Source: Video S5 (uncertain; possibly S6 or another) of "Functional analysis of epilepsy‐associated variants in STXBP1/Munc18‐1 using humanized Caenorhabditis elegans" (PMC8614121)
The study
The authors remove the worm gene unc-18, put human STXBP1 (wild-type or one of eight epilepsy-associated missense variants) in its place, and test locomotion, pharyngeal pumping and the response to the proconvulsant pentylenetetrazol (PTZ).

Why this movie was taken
If it is Video S5, it shows an unc-49(e407) worm, lacking a GABA-A receptor, in the PTZ assay; if S6, an unc-18 null worm carrying wild-type human STXBP1 in the same assay. Worms are put in 7 mg/mL PTZ in Dent solution for 15 minutes, then head movements are scored over 30 s. Other videos show crawling or untreated worms, so genotype and treatment are not certain. Single worm, one panel, color camera view without a fluorescent marker; 640 by 480 pixels. Frame interval and scale are not given.

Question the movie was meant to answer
How does this worm move its head and body over the recording, and is any movement repetitive?

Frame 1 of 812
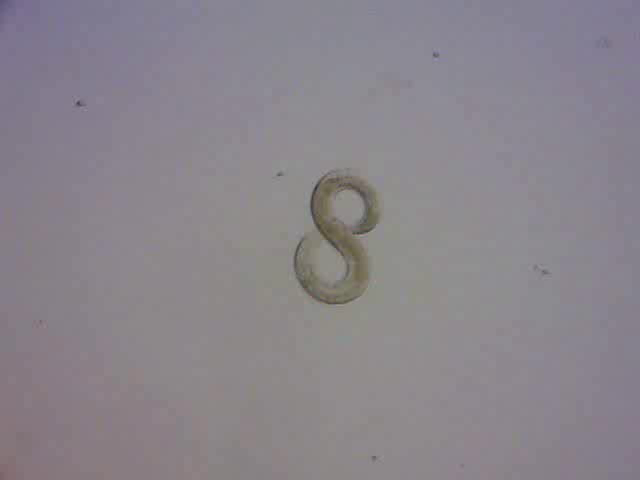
A *C. elegans* bends by contracting body-wall muscle on one side while the opposite side relaxes. Cholinergic motor neurons excite the muscle on the contracting side, and GABA neurons relax the other side through UNC-49, a GABA-A receptor. Head muscles have their own motor neurons, so the head can move apart from the trunk. Release of both transmitters requires UNC-18, the counterpart of human STXBP1, which binds syntaxin and helps SNARE complexes assemble so vesicles can fuse. PTZ is thought to antagonise GABA-A receptors. In worms with weakened inhibition, other work reports repetitive head bobbing, with the rest of the body often still. This recording tests whether such a pattern appears, though the worm's genotype and treatment are not certain.

At the start, the worm holds two deep bends in opposite directions, folding into a figure eight with both ends curled back toward the midbody. Muscle is therefore probably strongly shortened on one side of one half and on the other side of the other half, so alternating activity along the body is still possible. A coil this tight could be a passing phase of swimming or turning, or a sustained contraction; one frame cannot separate these. Nor can I yet tell head from tail securely, or judge any rhythm.

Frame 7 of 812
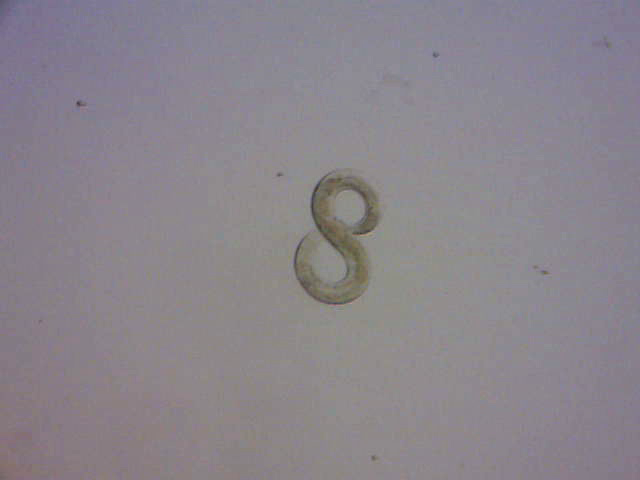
The worm keeps the same double-bend posture, with no visible movement of either end or of the trunk, so its body-wall muscles are holding their lengths or changing them too slowly to detect here. If the 812 frames cover roughly the 30 s scoring period, this interval lasts about a fifth of a second. A wild-type worm swimming in liquid typically makes a full bend cycle in about half a second, so it would probably have changed shape visibly in that time. This weakens the idea that the coil is a moment within vigorous swimming, though the timing is a guess.

A pause, slow bending or sustained contraction all remain possible. Stillness alone does not show that GABA signalling is impaired, and no head bob has yet appeared. The sharper gut and body texture comes from compression settling, not from a change in the tissue.

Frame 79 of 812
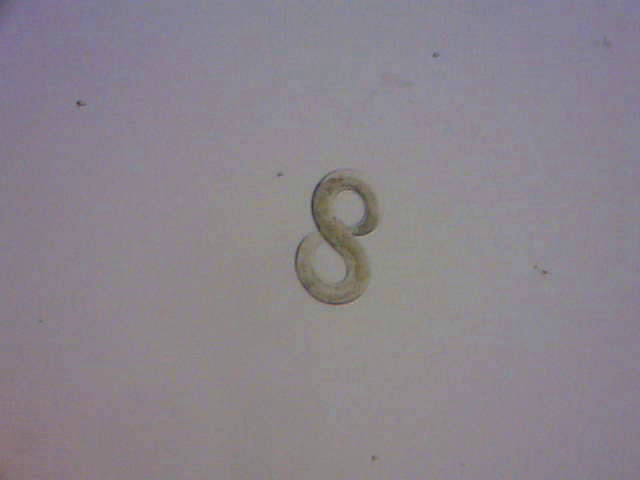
The worm holds its two opposite bends throughout this interval, so the trunk is not passing a bending wave along its body. If the movie spans about 30 s, this lasts nearly 3 s, enough for several swimming cycles in a healthy worm. That argues more strongly against active swimming than the earlier brief pause did. The body-wall muscles are probably either kept shortened on the inside of each bend by steady excitation, or quiet in a worm that came to rest in this shape.

The end curled in the smaller loop shifts slightly against the midbody, by less than its own width. This is barely above compression flicker and shows no clear return stroke, so I do not count it as a head bob.

A still trunk fits the body immobility reported in PTZ-treated worms with weakened inhibition, but the repetitive head movement that would make the pattern convulsion-like has not appeared.

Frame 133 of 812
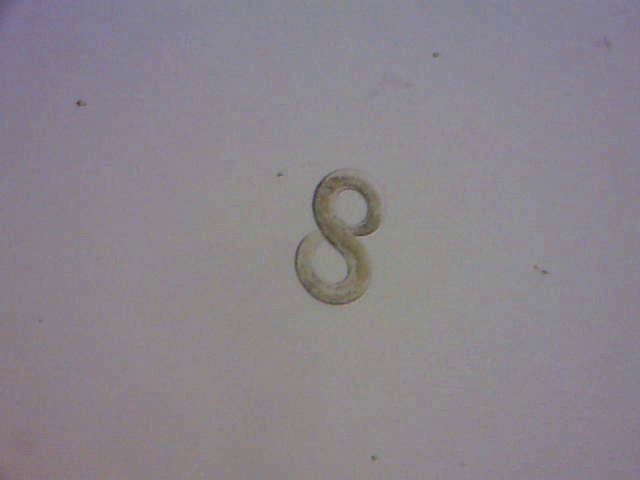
The worm keeps its figure-eight posture until just before the end of this interval, so neither end bobs and no bending wave travels along the trunk. Then, in the last few frames, the smaller loop shifts outward by nearly a tenth of a body width and widens slightly. The side of the larger loop that joins the midbody follows by about half as much, and the far side of the larger loop does not yet follow. Nearby debris stays in place, so the worm itself has begun to move.

Slight relaxation of muscle on the inside of the smaller loop, contraction on its outside, or both, would start the movement there. Fluid pushing a slack body would more likely carry both loops together from the first moment, though it cannot be excluded. If this is active, motor neurons can still change muscle length locally, and the coil is not a fixed, rigid contraction.

A single small shift without a return stroke cannot show rhythm. It also says nothing specific about GABA signalling, and I still cannot tell whether the moving end is the head.

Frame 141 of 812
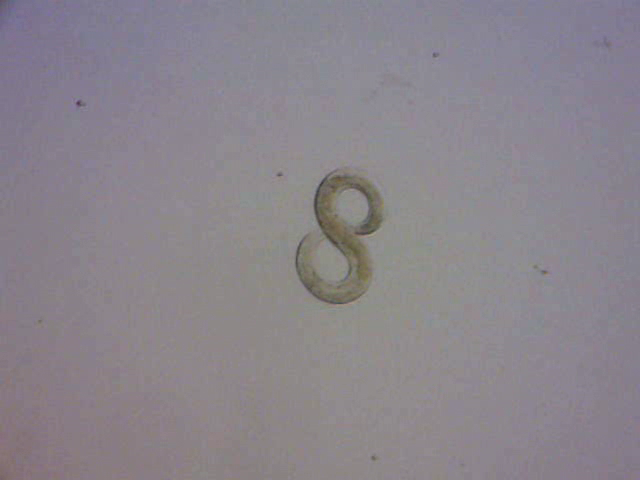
The worm keeps its double bend while the slow shift continues and spreads along the body. The smaller loop moves outward by nearly another tenth of a body width, and the whole larger loop now follows at about half that distance, its far side last of all. Nearby debris stays put, and there is no return stroke, so this is not a head bob.

The order and the gradient along the body support the idea of a local change in muscle length. Drift or rocking of a slack body should carry both loops off together, whereas bending that begins in one region would drag the rest along through the stiff cuticle and internal pressure. An outside push that reached the smaller loop first is not excluded.

Either way, the motion is slow: if the movie spans about 30 s, this interval lasts roughly 0.3 s, in which a swimming worm would complete over half a bend cycle. The motor circuit is therefore not driving a swimming wave along the trunk, and no repetitive movement has appeared.

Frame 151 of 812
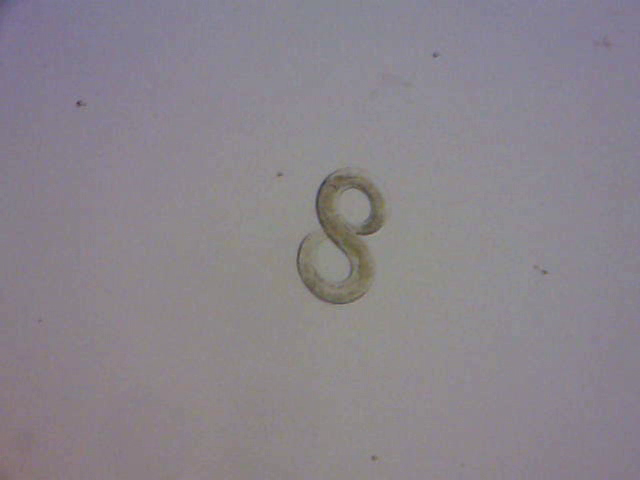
The worm keeps its double bend while its whole body shifts further in the same direction. The smaller loop, midbody and bottom of the larger loop now move by nearly the same amount, under a tenth of the body's width, with only the far side of the larger loop lagging. Nearby debris stays in place. Within this interval the loops barely change shape, so body-wall muscle lengths appear almost unchanged.

This near-uniform displacement would fit passive drift or slow rocking of the coil. It could also be the later part of a slow bend that began in the smaller loop and is now pushing the coil across the dish; the uneven start makes that at least as likely.

Neither end makes a return stroke and no wave passes along the trunk. The motor circuit is producing no visible rhythm, and the coil could still be either sustained contraction or quiet rest.

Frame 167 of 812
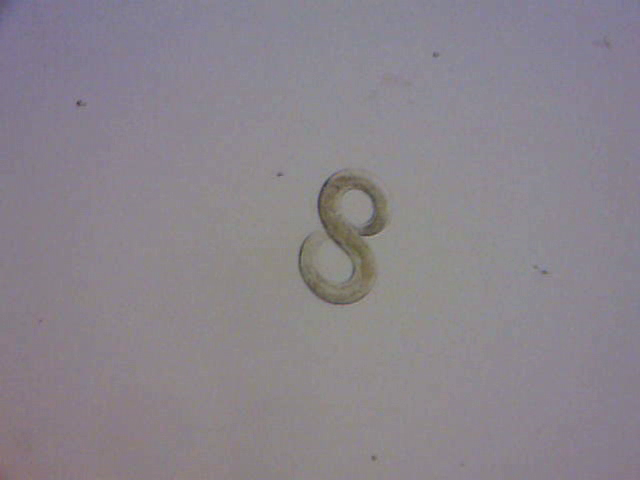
The worm keeps its double bend while the whole coil moves slightly further in the same direction, with nearby debris in place. In this interval all parts travel together, by under a tenth of a body width, and neither loop measurably opens or tightens. Such a small animal in watery fluid cannot propel itself without changing shape, so drift, rocking or a push against the dish must carry this stretch, even though the movement began unevenly along the body.

The persistence of the coil is more informative. In other work, inhibiting muscle on both sides lets internal elastic forces straighten the worm, and bending relaxes in about 0.3 s even in a fluid far more viscous than water (PMC8560089). This coil has lasted about 6 s if the movie spans 30 s. Sustained one-sided muscle tone in each loop is therefore probably holding it. Contact between the ends and midbody, or with the dish, could also help.

Such tone could reflect excitation without enough opposing inhibition, but it does not identify a GABA defect. Neither end bobs.

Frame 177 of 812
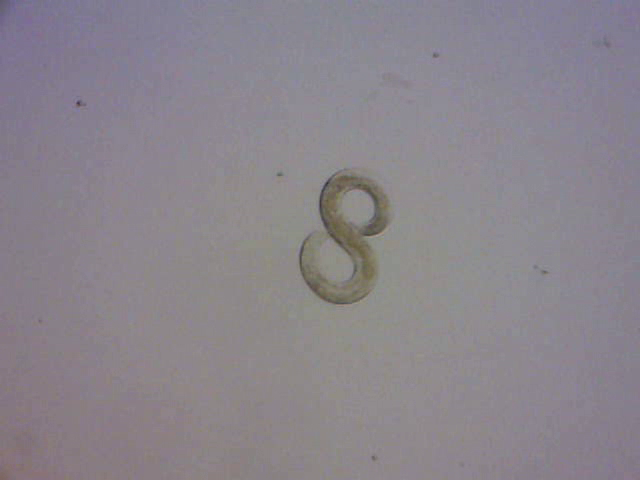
The worm holds the same double bend while the whole coil creeps very slightly further in the earlier direction, with nearby debris still in place. Both loops move together and neither opens nor tightens, so body-wall muscles on the inner and outer sides of each bend are keeping nearly constant lengths. This again fits a body held by steady tone and carried by slow drift or rocking, rather than one pushed along by its own bending.

If the movie spans about 30 s, the interval lasts roughly 0.4 s, long enough for most of a swimming bend cycle or for a brisk head movement to show. Neither appears. The motor circuit is therefore still producing no visible rhythm in the trunk or at either end. Because both ends remain tucked against the midbody, a very small movement at the tip could be missed. The shift does not help separate a GABA defect, a PTZ effect or ordinary quiescence.

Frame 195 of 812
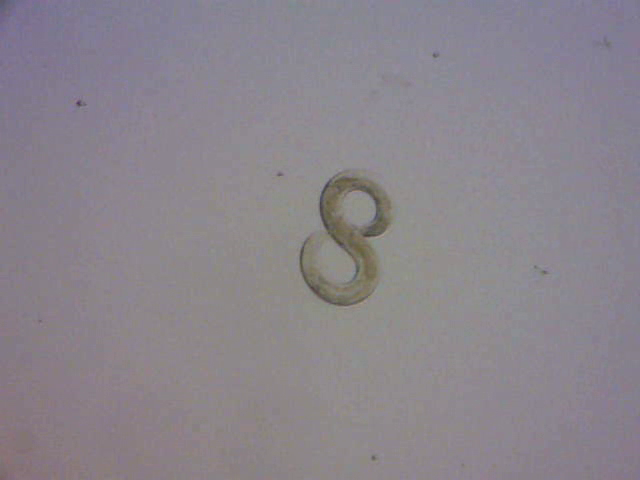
The worm's slow outward movement runs on through most of this interval and comes to a stop at its end. The smaller loop's outer side and the midbody side of the larger loop travel a further twentieth or so of the body's width, while the far side of the larger loop hardly moves. Since the movement began, the smaller loop has moved by almost half a body width and the far side of the larger loop by less than a fifth. The larger loop has therefore widened by about a fifth of a body width.

This is a real, small change of body shape, not just drift of a rigid coil. Muscle on the inside of the larger bend may have lost some tone, or muscle elsewhere may have pulled the midbody away while the far end was held, perhaps by contact with the dish. If the movie spans about 30 s, the whole movement took roughly 2.5 s, several times slower than a swimming cycle, and no wave or head stroke accompanies it.

So far the worm shows near-immobility without repetitive head movement, which could occur with PTZ, with a motor defect, or during a quiet spell, and does not favour one genotype.

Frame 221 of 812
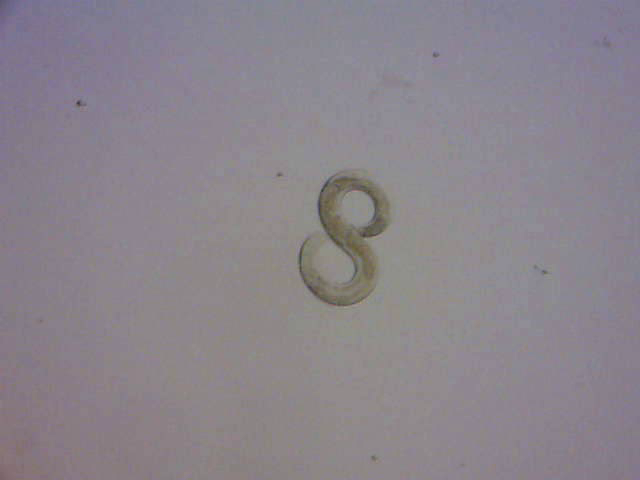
The worm keeps its double bend, but the slow movement now reverses: both loops move back toward where they started, by about a twentieth of a body width, with nearby debris in place. The return is slower than the outward movement. Neither loop clearly changes shape here, so the muscles on the two sides of each bend are nearly holding their lengths.

A steady fluid current would not turn back. The reversal fits elastic recoil of a body that had been pushed or bent aside, a slow fall or rise in muscle tone, or rocking of the coil on the dish. A single out-and-back movement over several seconds is far too slow to be a swimming stroke or a head bob.

If the movie spans about 30 s, the posture has now lasted about 8 s. Excitation reaching the muscle is therefore probably tonic rather than alternating, with no travelling wave and no stroke at either end.

The end in the larger loop looks paler, perhaps because a pharynx, which lacks the gut's dark granules, lies there. That tentatively makes it the head, but a thin tail could look similar.

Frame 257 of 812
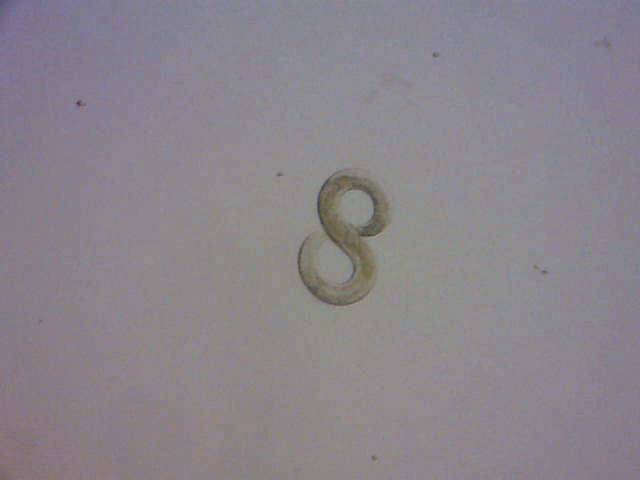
The worm holds its double bend with no travelling wave and no stroke at either end. The whole coil continues its slow return by only a few hundredths of a body width while nearby debris stays put. Neither loop clearly opens or tightens, so body-wall muscles are still keeping nearly constant lengths as the coil eases back.

If the movie spans about 30 s, this adds roughly 1.3 s, and the posture has lasted over 9 s. In other work, wild-type worms spend only about 2% of the first 90 minutes in liquid in a quiescent state (PMC2834598). If this worm had been in solution for only about 15 minutes, ordinary quiescence is unlikely, and a drug effect or motor defect is more likely. The two are not fully separate: the same study found increased quiescence in worms lacking GABA, and links the state to high cholinergic signalling. All this depends on the uncertain treatment and does not point to a genotype. Repetitive head movement remains absent.

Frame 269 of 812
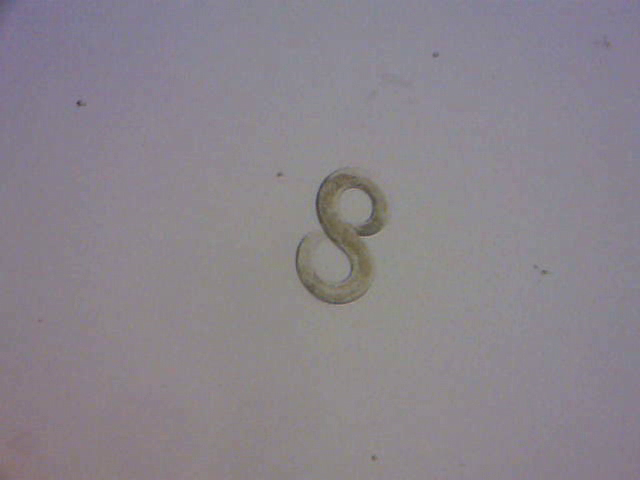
The worm still holds its double bend while the slow return speeds up. The larger loop moves back by about a tenth of a body width and the smaller loop by about half as much, with nearby debris in place. Both keep nearly the same curvature, so the body-wall muscles probably maintain most of their tone rather than starting a bending stroke.

The return covers more ground than in the previous, longer interval, so it is uneven. That makes a steady fluid current unlikely. Elastic recoil released as the coil slips free of weak contact with the dish, or a small change in muscle tone, could each produce this stop-and-go movement. The larger loop leading this time, where the smaller loop led the outward movement, suggests the two bends are not locked together.

The pale end of the larger loop becomes harder to follow where it meets the midbody. Low contrast and compression blur that boundary, so I do not count it as uncoiling or a head stroke. No repetitive movement is visible.

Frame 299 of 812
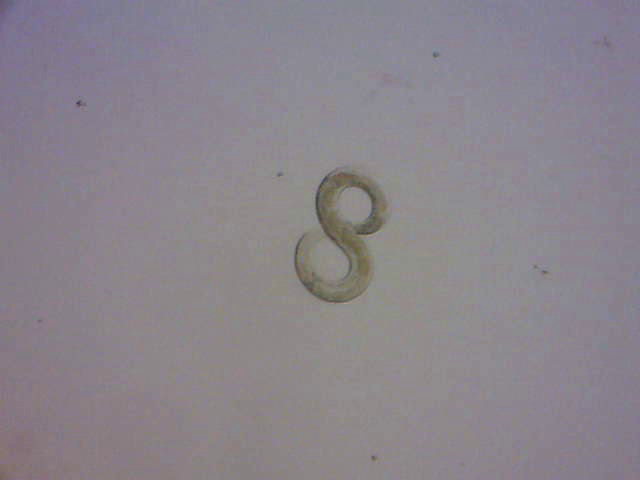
The worm holds its double bend as the slow return finishes. The larger loop eases back by up to a tenth of a body width in the first half of the interval and then rests, leaving its far side close to where it began. The smaller loop does not come all the way back: its outer side remains about a quarter of a body width away from its start, and its inner space is slightly wider than before. The out-and-back movement therefore left a small lasting change of shape, so the muscle lengths in that bend have probably been reset a little rather than merely rocked.

If the movie spans about 30 s, the whole excursion lasted about 6 s, and it did not lead into a bending stroke.

The pale end still rests close to the midbody and moves with the coil. Darker texture begins partway along that loop, as expected where a clear pharynx meets the granular gut. This slightly favours that end being the head, though compression changes the texture. If so, the head motor circuit is as quiet as the trunk's, with no repetitive movement so far.

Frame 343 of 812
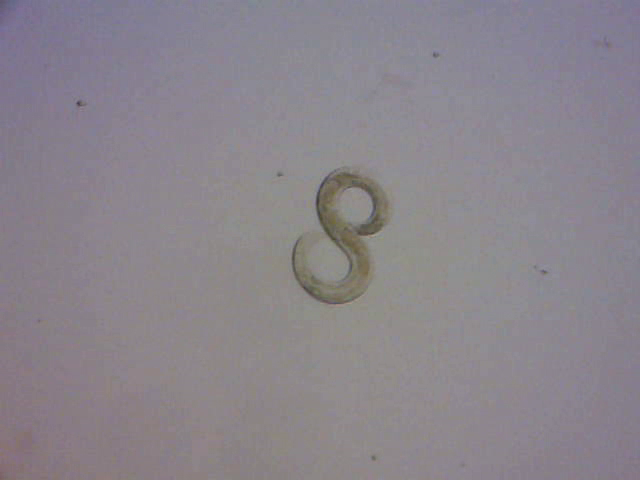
The worm still holds its double bend, but its two loops now move apart. The outer side of the larger loop, toward the pale end, shifts outward by about a tenth of a body width, while the side by the midbody stays almost still. The smaller loop's outer side moves the opposite way by about half as much, with debris in place. Most of this comes late in the interval.

Straight drift would carry both loops together, and turning as a unit would move the midbody side of the larger loop too, so the bends are probably opening slightly. Muscle on the inside of the bends may be losing some tone, or muscle on the outside may be shortening. The movement is small and the body edges are blurred.

If the movie spans about 30 s, this took roughly a second, slower than a swimming stroke. The pale end, tentatively the head, remains curled near the midbody with no return stroke yet, so the worm shows no repetitive head movement.

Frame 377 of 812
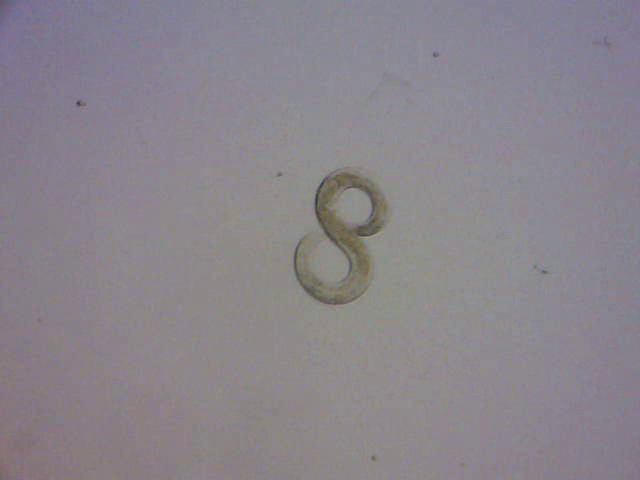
The worm still holds its double bend, and the slight opening of the larger loop now reverses. Its outer side, toward the pale end, moves back inward by a little under a tenth of a body width. The smaller loop settles back by about half as much, while the midbody side of the larger loop and nearby debris stay in place. Rotation of a rigid coil would have moved that midbody side as well, so the loop itself has tightened a little.

Muscle on the inside of the bend may have shortened weakly again, or the far end may have rocked out of the focal plane. Continued loss of tone would have let the springy cuticle keep opening the bend, so the brief opening was not the start of uncoiling.

If the movie spans about 30 s, this small out-and-in movement took about 2 s and the posture has lasted nearly 14 s. One such movement does not make a rhythm, and its slow sideways course does not resemble a head bob. The worm remains nearly immobile.

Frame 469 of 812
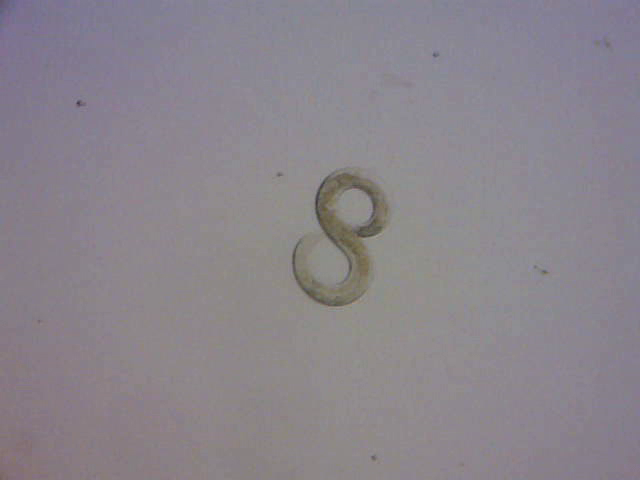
The worm still holds its double bend, but the larger loop loosens slightly again. Its outer side, toward the pale end that is tentatively the head, rests for most of the interval and then shifts outward by under a tenth of a body width, while the side nearest the midbody stays almost in place. Muscle on the inside of the bend may be losing a little tone, letting the springy cuticle and internal pressure widen the loop, or outer muscle may be shortening weakly. The blurred edge keeps this tentative.

This is the second small outward shift of that side, similar in size to the one before, with a rest of roughly 2 s between them if the movie spans about 30 s. Tone near the pale end may therefore be fluctuating slowly.

On that timing the interval lasts about 3.4 s and the coil has persisted for roughly 17 s, so most of the one-sided tone probably remains. No bending wave or head stroke is visible.

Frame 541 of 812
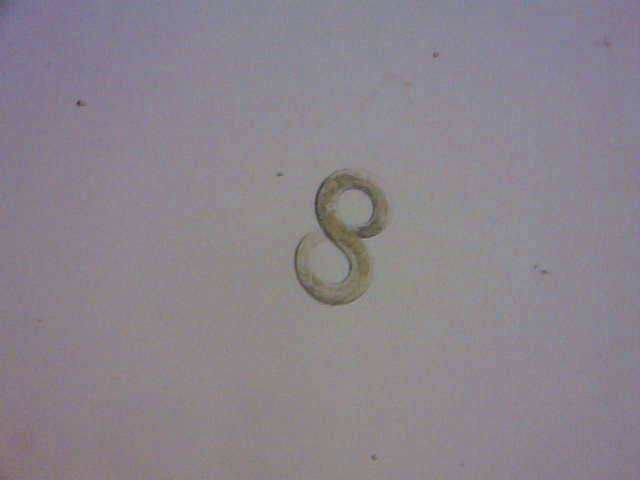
The worm still holds its double bend, but the slight loosening of the larger loop has not continued. Its outer edge, near the pale end that is tentatively the head, moves back inward by under a tenth of a body width early in the interval and then stays still, while the side by the midbody and nearby debris stay in place.

Continued loss of muscle tone would let the springy cuticle keep opening the bend, so relaxation of the inner muscle has not persisted. Inner muscle could be shortening weakly again, or the coil could be rocking slightly out of the focal plane.

This completes a second small out-and-in movement of the same side. If the movie spans about 30 s, the two are about 4 s apart, far slower than swimming, and each is only about a tenth of a body width or less, sideways rather than along the body axis. Two such movements do not establish rhythm and are not head bobs.

The posture has persisted for about 20 s. Sustained one-sided tone without a travelling wave remains the best reading.

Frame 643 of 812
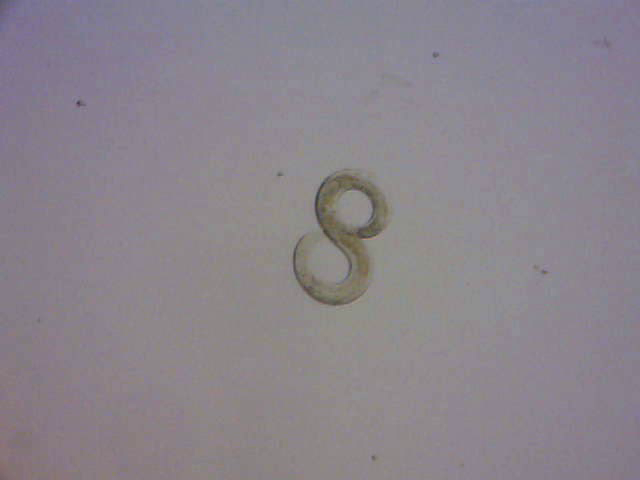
The worm keeps its double bend with no travelling wave and no head stroke, so one-sided tone in the body-wall muscles probably still holds the coil. The outer edge of the larger loop, near the pale end that is tentatively the head, stays nearly still and then, toward the end, drifts outward by about a twentieth of a body width. The side by the midbody, the smaller loop and nearby debris stay in place.

Having moved out and in twice, and now starting out again, this edge argues against steady relaxation or tightening of the inner muscle. Small fluctuations in tone or slight rocking out of the focal plane would both explain it. If the movie spans about 30 s, the outward drifts are about 4 and then 7 s apart, far too slow and irregular to count as repetitive bobbing.

The posture has now lasted nearly 24 s on that timing, which strengthens the case for persistent immobility but does not identify its cause.

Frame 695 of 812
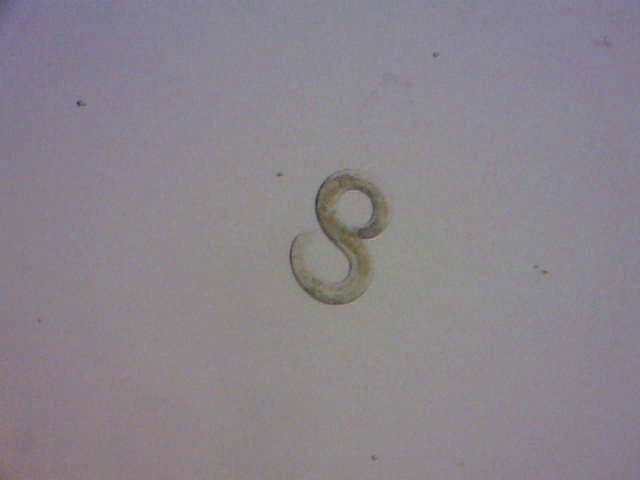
The worm's larger loop is opening, so the muscles that bend it are probably no longer holding constant lengths. Its outer side, toward the pale end that is tentatively the head, moves outward by a little over a tenth of a body width, while the side by the midbody, the smaller loop and nearby debris stay in place. The opening comes in steps: a shift lasting well under a second, a pause of about a second, then the start of another shift, if the movie spans 30 s. Unlike the two earlier outward movements, this one does not turn back.

Partial loss of tone on the inside of the bend would let the springy cuticle and internal pressure widen the loop, and weak shortening of outer muscle would do the same. The steps could be stepwise changes in tone, or a smoothly loosening body that repeatedly sticks to the dish and slips. Flattening of a tilted loop toward the focal plane remains possible, but rotation of the whole coil fits poorly.

The tone holding most of the coil persists, and this one-way local change is neither a head bob nor a swimming wave.

